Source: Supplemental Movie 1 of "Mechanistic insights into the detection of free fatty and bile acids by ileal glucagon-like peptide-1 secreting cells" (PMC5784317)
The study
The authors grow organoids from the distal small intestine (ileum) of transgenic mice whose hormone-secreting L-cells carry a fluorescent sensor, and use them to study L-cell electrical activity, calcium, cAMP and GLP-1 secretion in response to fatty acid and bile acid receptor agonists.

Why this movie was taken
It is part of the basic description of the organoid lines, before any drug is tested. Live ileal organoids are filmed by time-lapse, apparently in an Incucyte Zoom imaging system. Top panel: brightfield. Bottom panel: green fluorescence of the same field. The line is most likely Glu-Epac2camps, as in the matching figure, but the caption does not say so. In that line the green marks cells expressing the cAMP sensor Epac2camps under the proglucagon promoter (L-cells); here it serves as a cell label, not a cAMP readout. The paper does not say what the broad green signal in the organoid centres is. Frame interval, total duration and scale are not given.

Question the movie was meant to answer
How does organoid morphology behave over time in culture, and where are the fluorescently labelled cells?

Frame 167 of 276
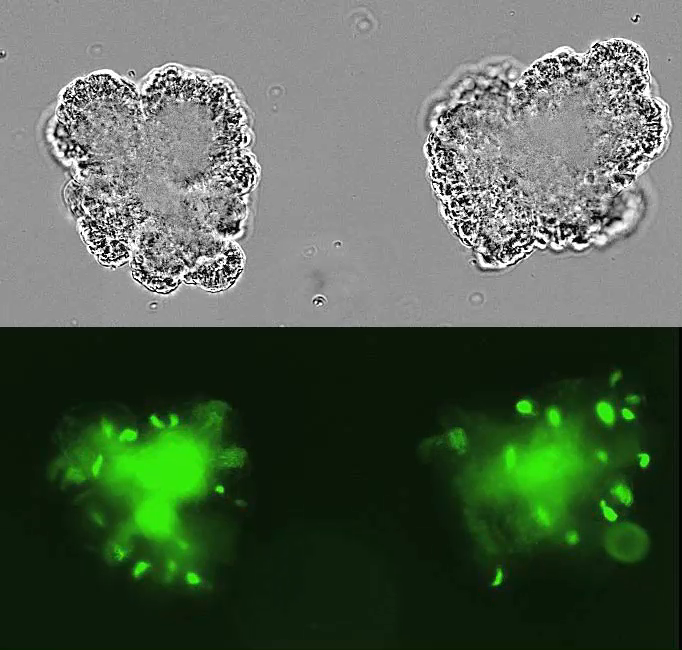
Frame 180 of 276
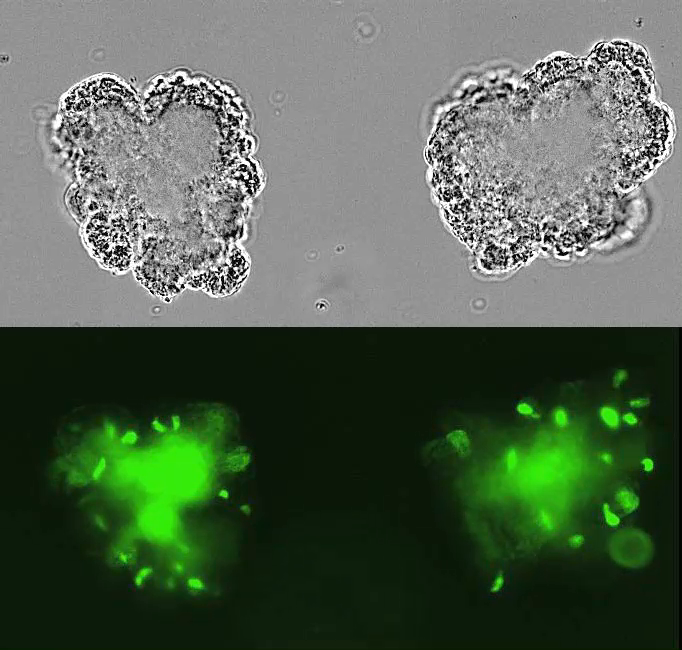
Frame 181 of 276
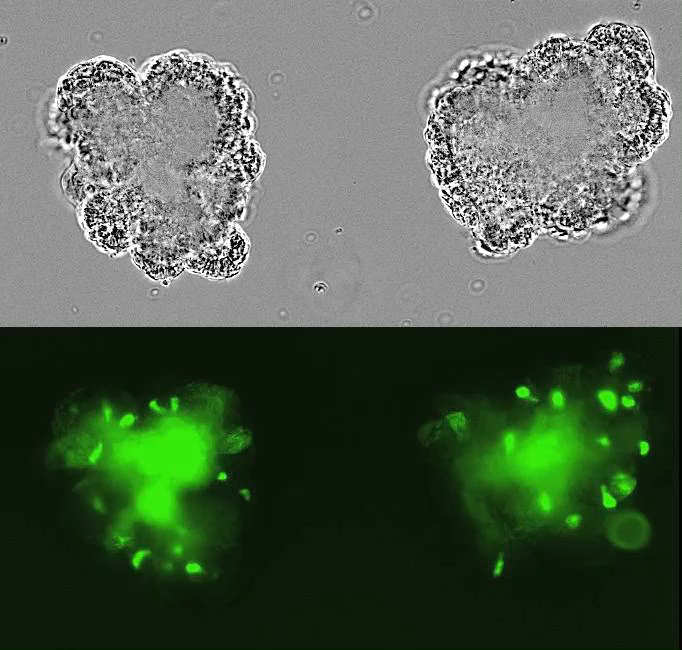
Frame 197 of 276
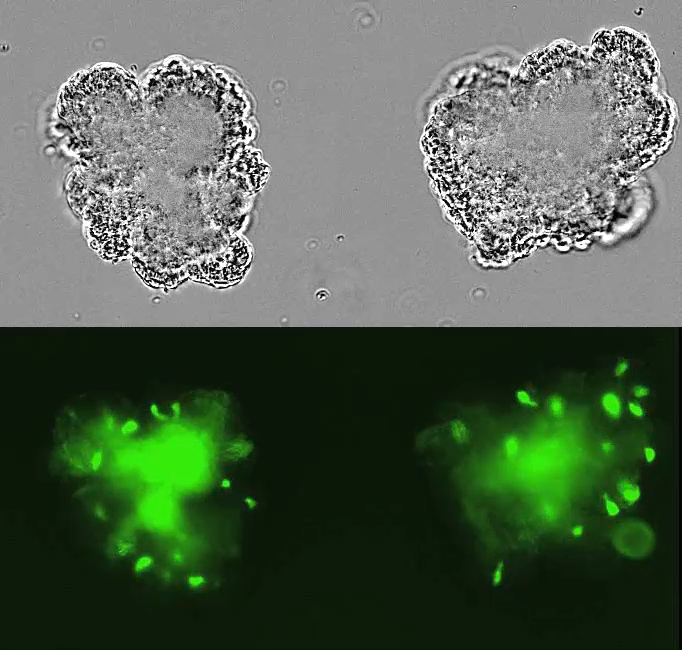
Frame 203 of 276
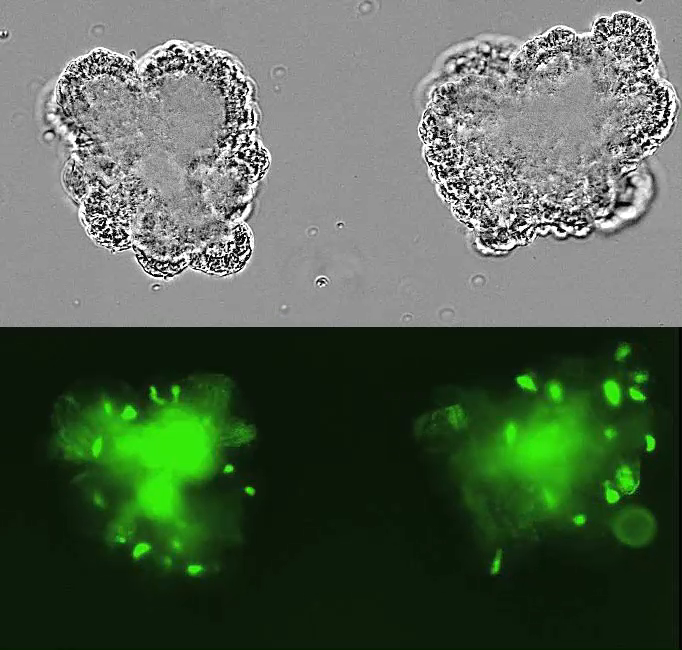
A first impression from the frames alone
A bud forms first, then gains a labelled L-cell, while the older L-cell beside it shrinks and dims. Seen: the bulge precedes the spot. The new spot appears about frame 157, brightens through 203 and stays bright in the rounded bud at 271. The established L-cell near the bud base, brighter at 163-170, becomes a small weak dot by 264-271, and the gap between the two visibly widens. The opposite trends in neighbouring cells are the added point: one simple refocus should not brighten one and fade the other unless the wall is tilting. Inference: a newly differentiated L-cell in a young crypt, with the older one displaced from the plane, losing reporter, or on its way to being shed.

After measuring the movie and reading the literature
Hormone cell lights up inside existing gut bud
In one filmed mini-gut a small bulge formed first and a single cell in sharp focus inside it then gradually gained the gut-hormone label as the bulge became a bud, while an older labelled cell at its base lost about a third of its signal, as several other labelled spots in the movie also did.

Small-intestinal organoids grow crypt-like buds whose stem cells supply new wall cells, including rare hormone-producing L-cells. Does this movie show an L-cell being made in a young bud, and does the older L-cell beside it fade as a consequence? This is one bud and one pair of cells. The file has no z-stack and no stain of these cells, so identity, depth and cause are untested.

The sequence is there. The movie holds 46 real acquisitions. A shoulder on the left organoid's wall rises from 0-2 px at frames 94-124 to 5-7 px at 130-160 and 12-16 px from 196, becoming a necked bud only by 244-274. Label at the later spot is flat from 64 to 136, with no other spot nearby, passes its own noise at 142-154, and climbs to about thirty times its starting value before and beyond display clipping. So a shallow bulge leads the label by a few acquisitions, and most of the outgrowth follows it.

The main alternative is a labelled cell drifting into focus. That is common here: of ten spots that start dim, six are broader when dim. This cell is one of the four that are not. Its fitted width is 3.0 px dim and 3.3 px bright, whereas blurring its own image to that dimness makes it two to three times wider; only the faintest fit, at frame 148, was wider. Brightfield texture at the site is equally sharp before and after, and a 1 px blur would nearly halve it. The simplest inference is that a cell already in the wall turned on the reporter, which in this line mostly coincides with proglucagon.

The older cell loses about a third of its signal and nearly half its area, and the gap nearly doubles. The first reader overstated this: its peak stays near the top of the display, and it held steady at 160-214, when the new cell rose most steeply. Its narrowing profile and faint tail suit a shape change, tilt or partial reporter loss. No shedding is seen. Six of sixteen comparable spots fell about as much or more, and the pair's fluctuations are uncorrelated. The pairing needs no special cause.

The paper cites this movie for bud formation and L-cell location but not for order or single-cell trajectories. Published tracking already shows secretory cells committing inside crypts and an enteroendocrine reporter rising live. What remains is one clean example with a later-stage label. A second lobe shows the same order by eye. The frame interval is not given, so no rate in hours can be stated. A confocal stack with a constitutive label would settle both cells.

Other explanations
1. A labelled cell coming into focus or rotating into view: about 15%. For: single-plane widefield, and 6 of 10 dim-starting spots in this movie behave that way. Against: constant width and constant brightfield sharpness for this cell.

2. A pre-existing labelled cell hidden by tissue and then uncovered: about 6%. Against: scattering should broaden it (inference). Not tested.

3. Brightening from sensor state (cAMP) without new expression: about 3%. Against: more than tenfold rise from background (inference). Not tested.

4. Display scaling, illumination or compression: about 1%. Against: gel background 22-23 from about frame 64 on, neighbours changing in opposite directions.

Old cell, all untested: (a) shape change or tilt, about 50%: narrower profile and faint tail from 208-214; (b) reporter loss or hormone switching on leaving the crypt, about 30%; (c) simple defocus, about 10%: the profile narrows instead; (d) early shedding or death, about 10%: still in the wall at the last frame.

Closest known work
Nearest: PMC10438469 (opened). Live tracking in budded mouse organoid crypts shows future secretory cells commit deep in the crypt, and a Neurog3 reporter marking enteroendocrine cells rose simultaneously in two nearby cells. Same: an enteroendocrine reporter rising live in organoids with crypts. Differs: early marker, 3D tracking, two cells rising together. What is left as new: one example with the later, proglucagon reporter, and its order relative to one bulge.

PMC9708068 (opened): all-cell tracking in growing organoid crypts; cells made continually and some extruded; no L-cell label.

PMC10778503 (opened): enteroendocrine cells start hormone genes in the crypt and change them on leaving it, citing Gehart 2019 and Beumer 2018 (neither opened). Only a possibility for the older cell.

PMC9858500 (opened): imposed curvature templates crypt formation; cites work in which the first Paneth cell precedes the crypt. No L-cells.

PMC3800075 (opened): organoid time-lapses of bud formation.

PMC7342002 (opened): human proglucagon-Venus organoids; no time-lapse of a new L-cell in the passages read.

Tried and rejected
Raw frame-by-frame timing: most frames are held duplicates. Peak intensity for bright stages: clipped. Tilt as a cause of opposite trends: frame-to-frame changes do not anticorrelate. My earlier claim that other dim-but-narrow onsets support the finding was narrowed after a systematic count: 4 of 10 including this cell, 6 of 10 against. Tracks 17 and 24 proved to lie in one lobe, so they count as one lobe. Gel-strip phase correlation gave stage shifts, but the old cell's track served as the local reference. One paper asked for by id was not in the collection.

